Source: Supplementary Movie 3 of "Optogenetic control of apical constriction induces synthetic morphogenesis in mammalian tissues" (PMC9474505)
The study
The authors built OptoShroom3, a two-part, blue-light-switchable version of Shroom3, a protein that recruits the kinase ROCK to apical cell junctions. They test what switching it on does to the shape of mammalian epithelial cells and tissues.

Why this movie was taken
It follows cell shape in 3D when a small group of cells is illuminated. A confluent MDCK monolayer on glass stably expresses OptoShroom3 and iRFP-CAAX, which labels the plasma membrane. A 488 nm laser stimulates a rectangular area for 2 h (26.5 × 26.5 µm, about 4 cells on average, in the matching figure); a white rectangle marks it. The opening card announces iRFP-CAAX apical and lateral slices and a 3D reconstruction. In the reconstruction, cells are separately segmented solid bodies; their colours appear only to tell cells apart. The exact panel layout is not stated. The last frame's clock reads 3.83 h; the first usable frame is a title card without a clock. No scale bar is stated for the movie.

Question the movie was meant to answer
Does the shape of cells inside or around the stimulated area differ before, during and after illumination, and if so, how?

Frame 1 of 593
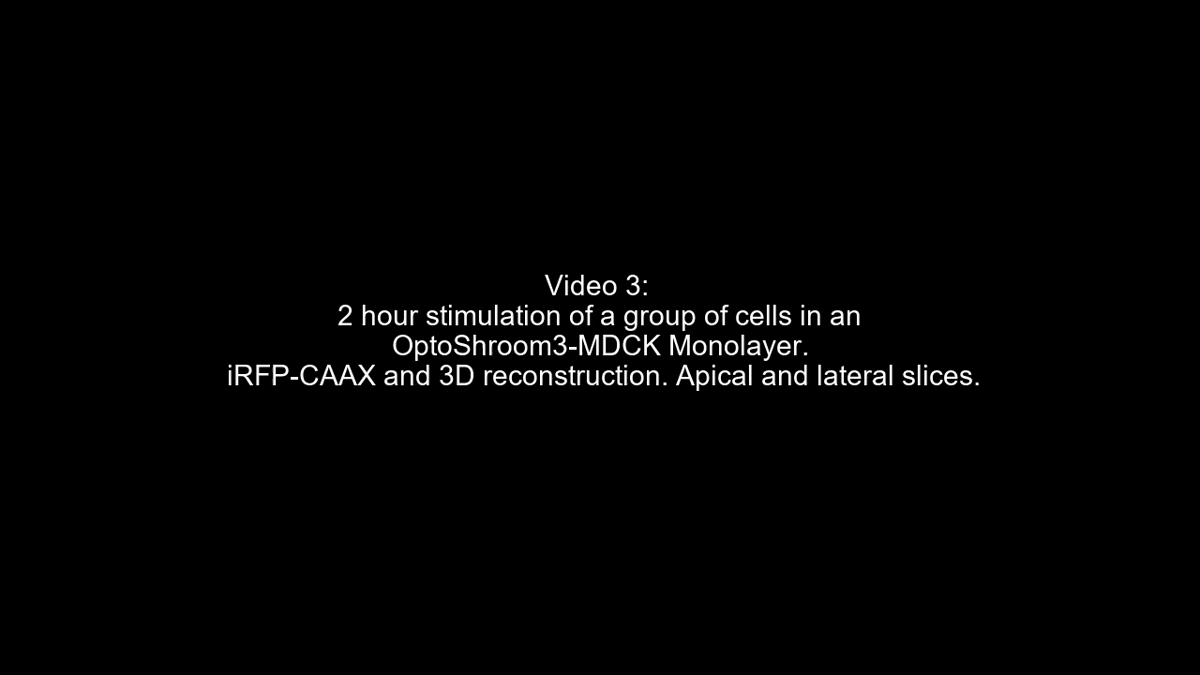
MDCK cells form a polarised kidney epithelium: a single sheet, here on glass, joined near its apical surface by junctions that carry a belt of actin and myosin II. Contraction of that belt tends to shrink each cell's apical face, while cell-cell adhesion passes the pull to neighbours and basal attachment to the glass resists it. In other epithelia, such as the folding neural tube, Shroom3 drives apical constriction by bringing ROCK to apical junctions, where ROCK raises myosin activity. OptoShroom3 splits this job between an actin-binding, apically targeted part and a ROCK-binding part, which blue light joins and which should separate in the dark.

The experiment will switch this on in about four cells for 2 h, asking whether they narrow apically, whether they compensate by changing height or basal width, whether neighbours stretch, and whether shape recovers afterwards. iRFP-CAAX outlines the membranes but does not report ROCK or myosin activity, so contractility must be inferred from shape. Its far-red excitation should leave the blue-light switch off.

The opening frame is only a title card, with no cells or clock, so the resting shape of the sheet cannot yet be judged. Before illumination the switch is presumably off, with only the cells' own contractility acting.

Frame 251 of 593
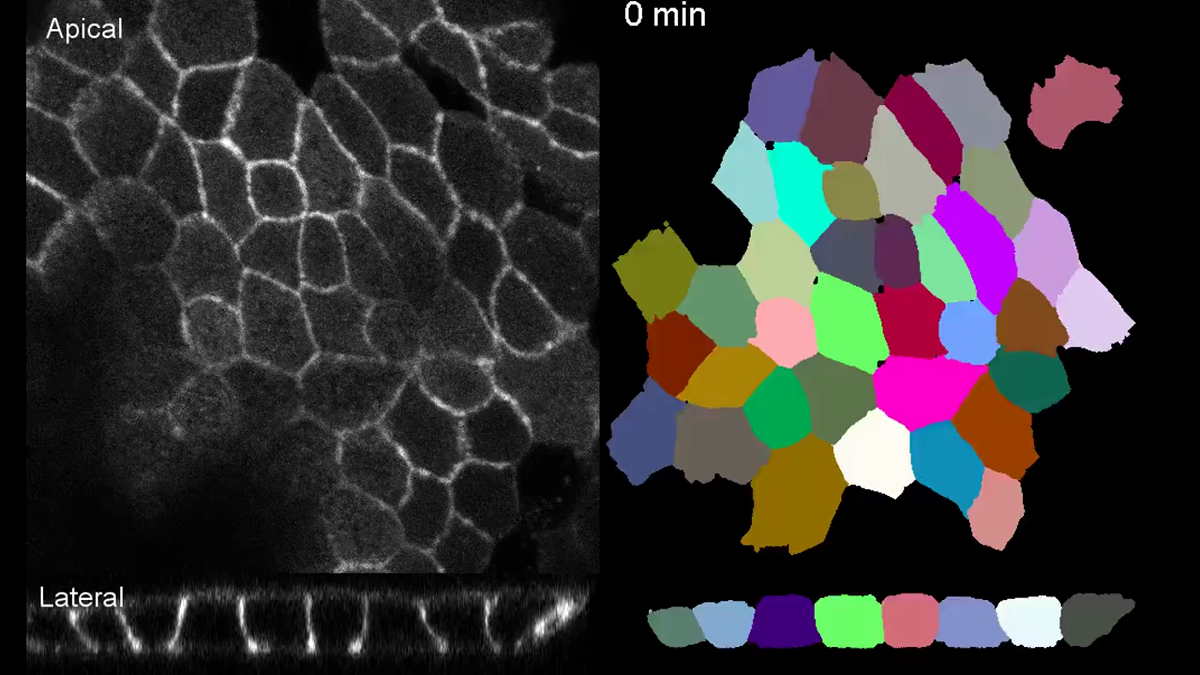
At the start of its clock, the MDCK sheet is at rest, with each cell's cortical tension, adhesion to neighbours and grip on the glass roughly in balance. No stimulation rectangle is shown, so I read this as the baseline with the switch off. The iRFP-CAAX outlines already show unequal apical faces: small rounded cells sit beside large or elongated polygons. That range probably reflects local crowding, cell-cycle stage and uneven junctional tension, so each cell must be compared with its own starting shape.

In the lateral slice, the cells are low and box-like, about as tall as they are wide if the axes share a scale. Their apical surface is nearly flat, and their side walls lean in varied directions, so there is no shared apical narrowing or fold. The dark areas in the apical slice need not be holes; an uneven sheet can leave the focal plane there.

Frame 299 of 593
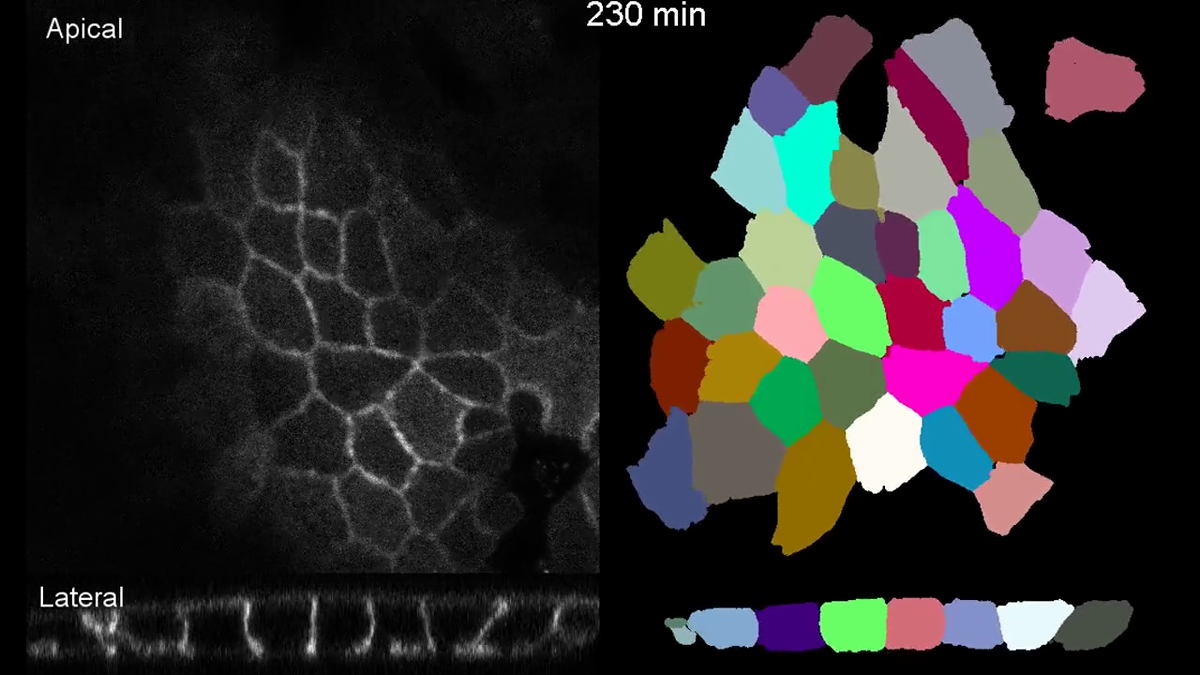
The light-activated MDCK cells narrow apically and grow taller, then relax, a reversible response that the two endpoint shapes hide. The rectangle is on from 30 to 150 min. By 40 min, cells inside it already have outlines about 13% smaller on average; they level off 25 to 28% smaller from 80 to 150 min. They are widening at 160 min, the first view after the rectangle has gone, and at 230 min most are near their starting size. The likely mechanism is that OptoShroom3 brings ROCK to apical junctions and raises myosin tension; in the dark its halves separate and tension falls.

In the lateral slice, the apical membrane over the group lifts while the base stays put, so these cells become roughly 15% taller than before light and sink back within about 20 min of dark. Cytoplasm displaced by the tightening apex probably goes into height, as expected if volume is roughly conserved. No fold or pit forms.

Outside the rectangle, two cells round up and are followed by smaller cells, probably mitosis. One rounded cell sits in the gap in the segmentation, so that gap is not by itself evidence of tearing.

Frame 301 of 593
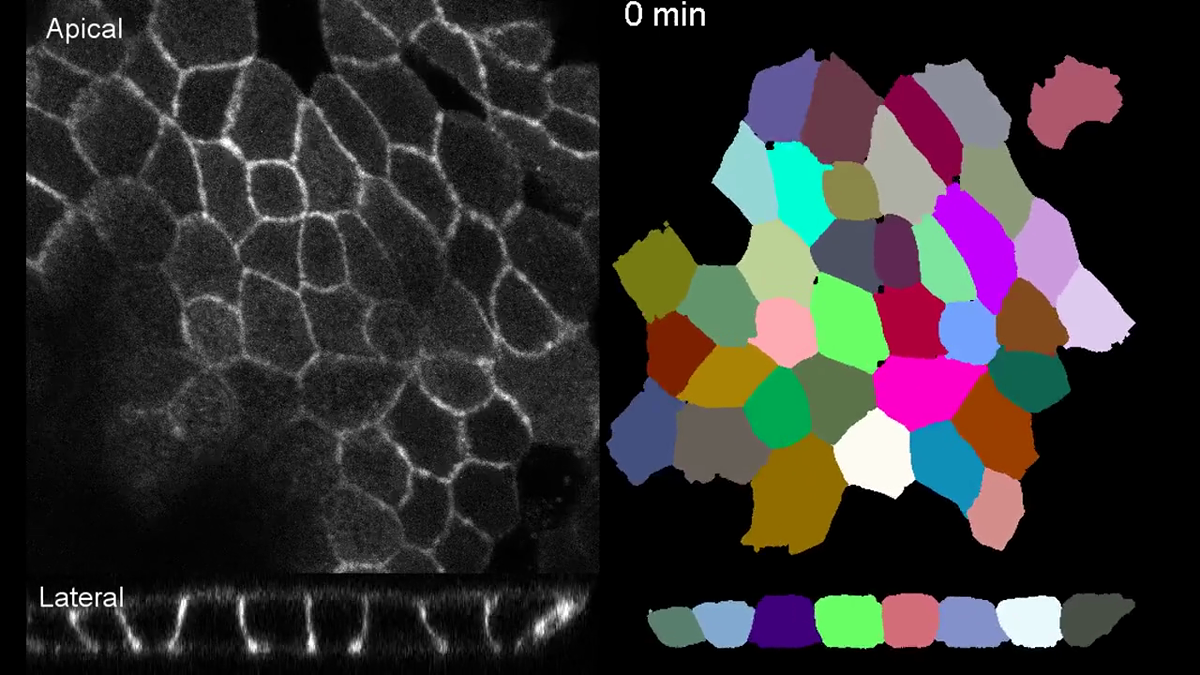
The MDCK sheet has not snapped back to an earlier shape. The clock returns from 230 to 0 min and the same segmented cells reappear in their starting arrangement, so the movie has restarted and the sheet is again in its pre-stimulation state, with no rectangle shown.

Side by side, the two ends of the experiment support recovery. Most central cells keep the same neighbours and have similar outlines, and the lateral slice has nearly the same height. The contraction therefore probably left little permanent junctional rearrangement, as expected if ROCK leaves the junctions in the dark and adhesion holds. Recovery is not exact, though: one slender central cell starts wedge-shaped and ends broader.

The largest differences lie at the upper margin, where two large adjoining cells at 0 min are smaller by 230 min and flank the segmentation gap. That fits the probable divisions noted earlier better than a lasting effect of light.

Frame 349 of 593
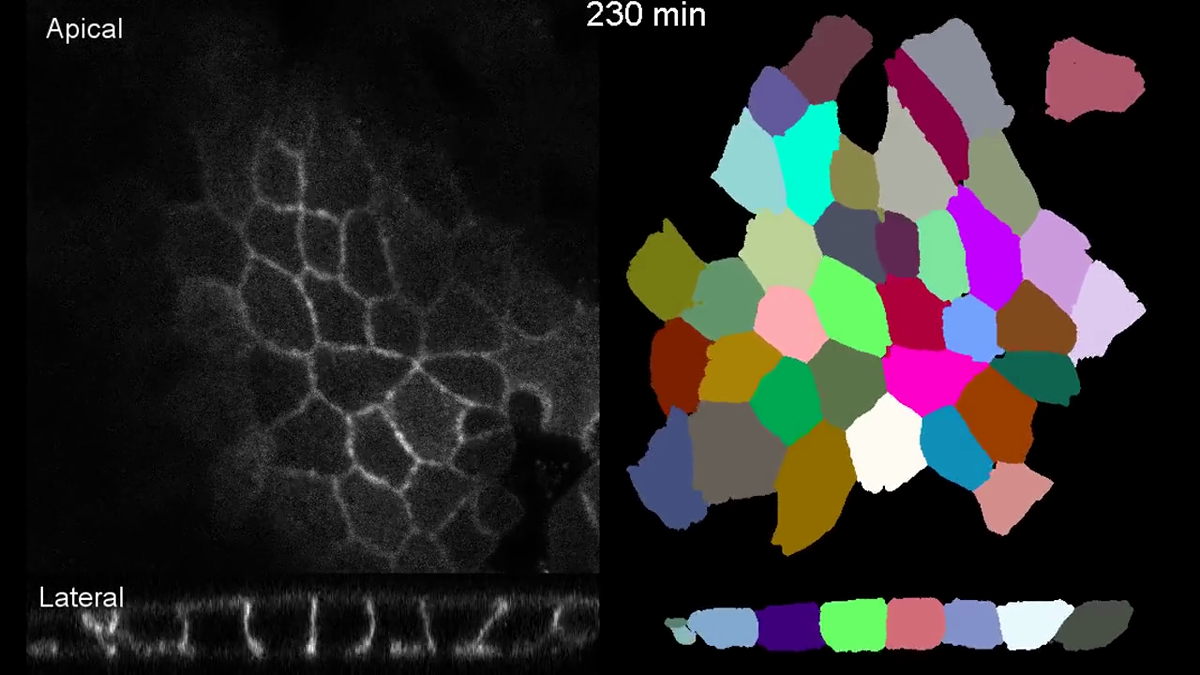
The activated MDCK cells narrow early, hold, then relax. This is the same 0 to 230 min recording replayed, so it is not a second stimulation or independent confirmation. All five cells lying mainly inside the rectangle shrink, but unevenly: the small cell in the middle of the group loses almost half of its apical area, while the largest illuminated cell and the slender wedge beside the small one lose about a fifth. Unequal OptoShroom3 levels, partial illumination or resistance from neighbours could explain the spread. A sustained plateau fits ROCK-driven junctional tension balanced by adhesion and grip on the glass.

The response does not stop at the rectangle. Several cells that straddle or touch its border narrow too, some by about a third, perhaps because their shared junctions are lit. Most cells further out keep their area but are drawn toward the group, typically by about 2 µm, and largely move back in the dark, as expected if intact contacts pass the pull on. In the lateral slice an illuminated edge cell becomes a wedge with a narrow apex on a broad base, while its outer neighbour leans over it and widens apically.

The segmentation gap contains membrane-bounded cells, supporting division rather than tearing; fading outlines elsewhere may reflect focus or bleaching.

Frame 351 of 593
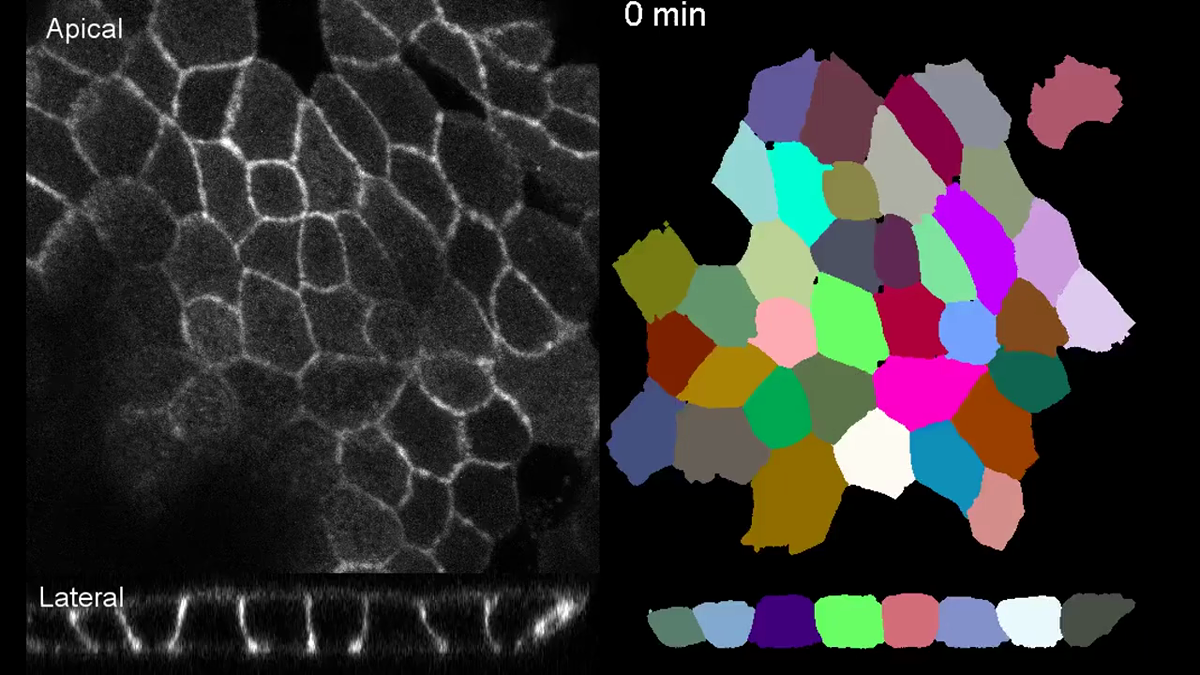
The MDCK cells are not springing back here: the clock drops from 230 to 0 min and the same starting arrangement returns, so the recording has simply restarted, before stimulation.

Matching the two ends again, the central cells keep most of their contacts, consistent with junctions that stayed adhesive while tension rose and fell. The slender central cell is a tapering wedge at 0 min but broader and blunter at 230 min, so some residual remodelling or ordinary drift persists. The flattened neighbour at the side is likewise rounder at the start.

The lateral slice qualifies my earlier reading of little change: it holds for the middle cells' height, but the end cell is a full box at 0 min and only small fragments at 230 min, where membranes crowd together. That cell probably shifted out of the slice; division or extrusion cannot be excluded.

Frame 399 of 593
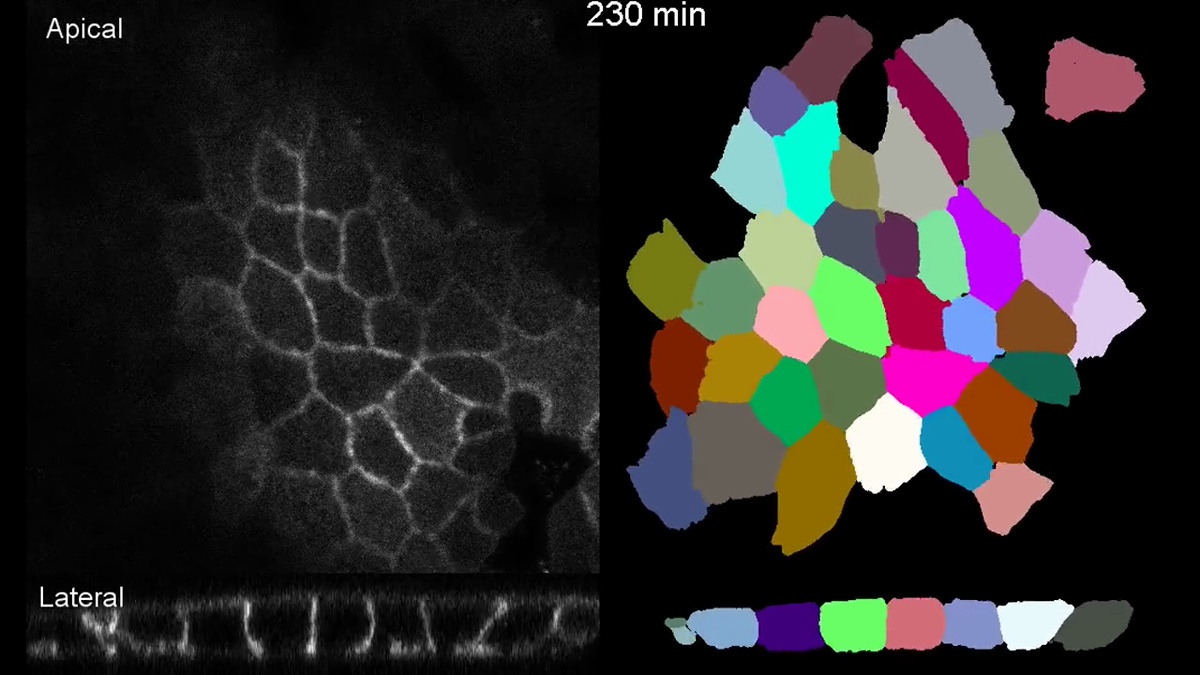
The illuminated MDCK cells tighten their apical faces soon after activation, keep them tight, and loosen over tens of minutes in the dark. This is the same recording again, so it adds detail rather than a replicate. Most of the shrinkage comes between 40 and 80 min and persists to 150 min. About half of the lost area returns within 20 min of the last illuminated view, and the rest more slowly; the most contracted cell is still about a tenth smaller at 230 min. The fast part fits the switch releasing and tension decaying, the slow part perhaps remodelled cortex or junctions.

The wedge-shaped cell shortens by about a fifth and its tapered end broadens from 40 min onward. It regains its length in the dark, but the end stays broad, suggesting that some remodelling outlasts the added tension. Beside the group, one neighbour flattens lastingly. The cell adjoining it rounds up between 10 and 30 min, before or just as light begins, and leaves the apical plane by 50 min, so this crowding may explain the neighbour's shape better than the group's pull; whether the rounded cell divides or is extruded is not clear.

In the lateral slice the group stands slightly proud of the sheet during light, with no fold. The distant end cell dwindles gradually, favouring drift out of the slice over sudden loss.

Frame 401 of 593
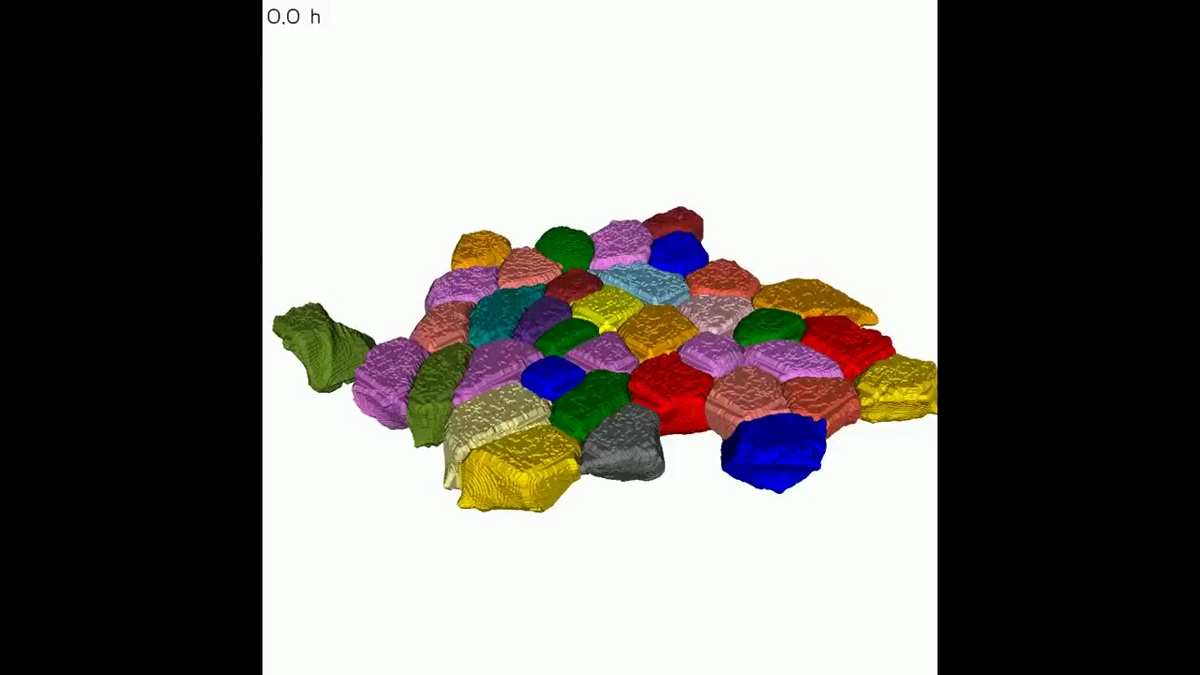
The MDCK cells are back at 0.0 h, before stimulation, now as whole segmented bodies. This is probably the same recording, since 230 min matches the reconstruction's 3.83 h end, so any contraction that follows would not be a replicate.

At rest, the cells form a low, continuous sheet with no central pit or fold. Many upper faces, presumably apical, are gently domed with shallow grooves between neighbours. That shape would fit internal pressure bulging each apical cap while the junctional actomyosin belt holds its rim, although segmentation could also round the edges. Exposed side walls at the margin show block-like cells of varied shape, and the detached, twisted body probably has unsegmented neighbours rather than being truly isolated.

If a cell roughly conserves volume, apical narrowing must be offset by greater height, a wider base or a bulging cap. The lateral slice already showed the illuminated cells growing taller along one line; this view can add how the caps and the surrounding cells respond, although the central cells' side walls are hidden.

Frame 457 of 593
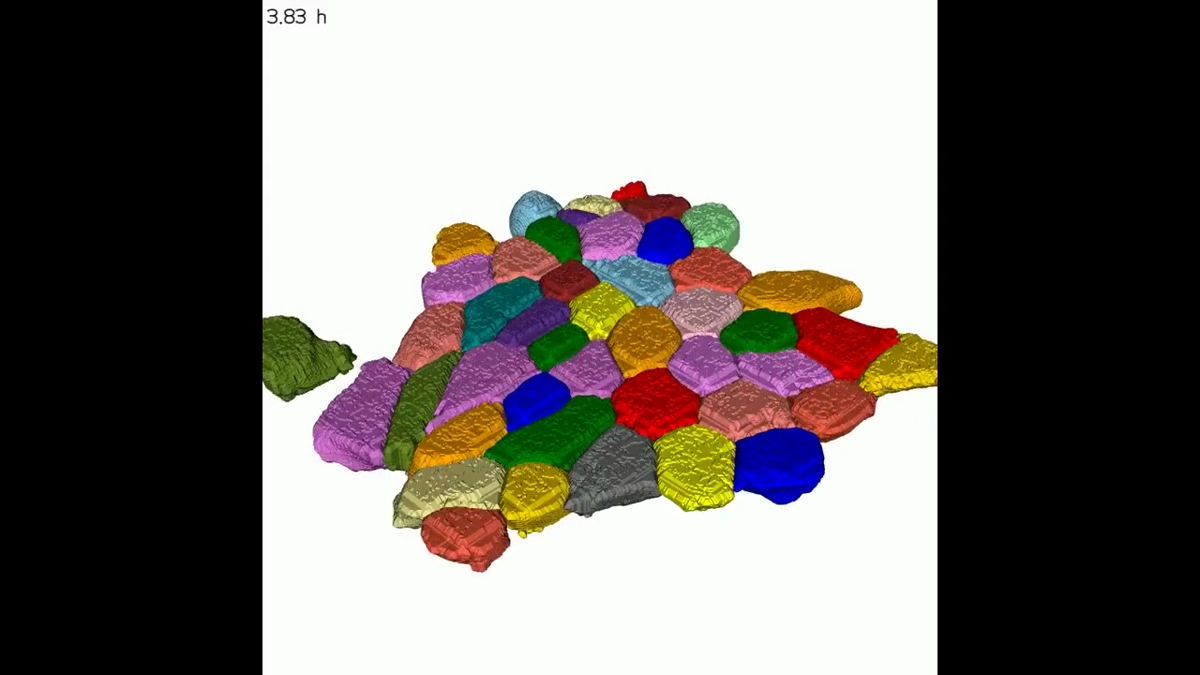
The MDCK sheet shows two shape changes with different causes. In its middle, where the illuminated group lies though this view shows no rectangle, several cells narrow at their upper faces from about 0.67 h, are tightest by about 1.83 to 2.5 h, and look more domed with deeper grooves between them. They broaden again from 2.67 h, although a steeper viewing angle late in the sequence exaggerates this. A ROCK-tightened apical rim would push cytoplasm upward, which agrees with the taller cells in the lateral slice; here the side walls of the central cells are hidden. No pit forms, perhaps because only a few cells pull against firm adhesion to glass.

At the margin, two adjoining cells round up by 1.5 to 1.83 h and bulge above the sheet. By 2.17 h each is replaced by two smaller bodies, which flatten into polygons by 3.83 h. This strengthens the case for mitosis: MDCK cells are known to round by actomyosin contraction and hydrostatic pressure (PMC4696517), then daughters respread. Other bodies appear at the edges without a visible rounded parent, so they are more likely newly segmented cells.

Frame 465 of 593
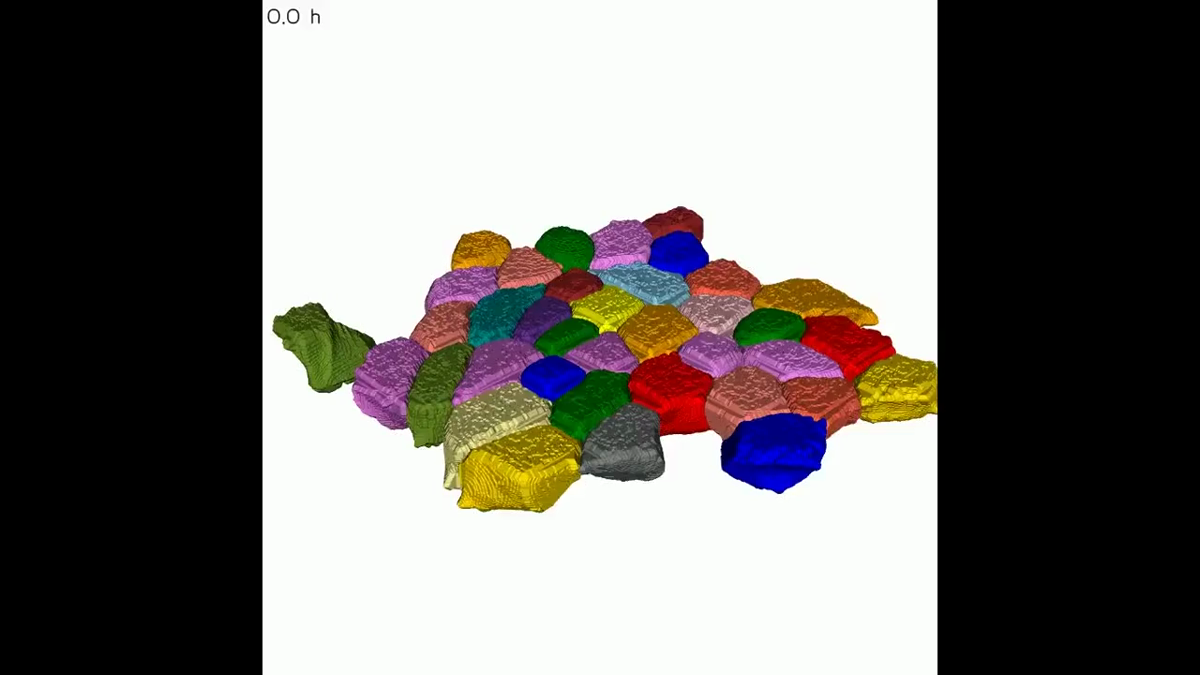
The MDCK cells have not undergone a sudden shape change: the clock has gone from 3.83 to 0.0 h, so the reconstruction has restarted before stimulation, and no new contraction can be read here.

Matching the two ends separates reversible from lasting change. The central cells, probably including the illuminated group, keep most of their neighbours, which fits junctions that transmitted ROCK-driven tension without much cell exchange. The lasting differences lie at the near margin: two large, block-like cells at the start occupy roughly the territory that four smaller cells fill at the end. That agrees with the two divisions inferred earlier, since daughters would partition the parent's space. An adjoining cell is compact at 0 h but elongated by 3.83 h, probably because it repacked around those daughters, although some pull from the illuminated group remains possible.

The lower viewing angle now shortens the upper faces, so these views cannot show whether apical area or height recovered fully.

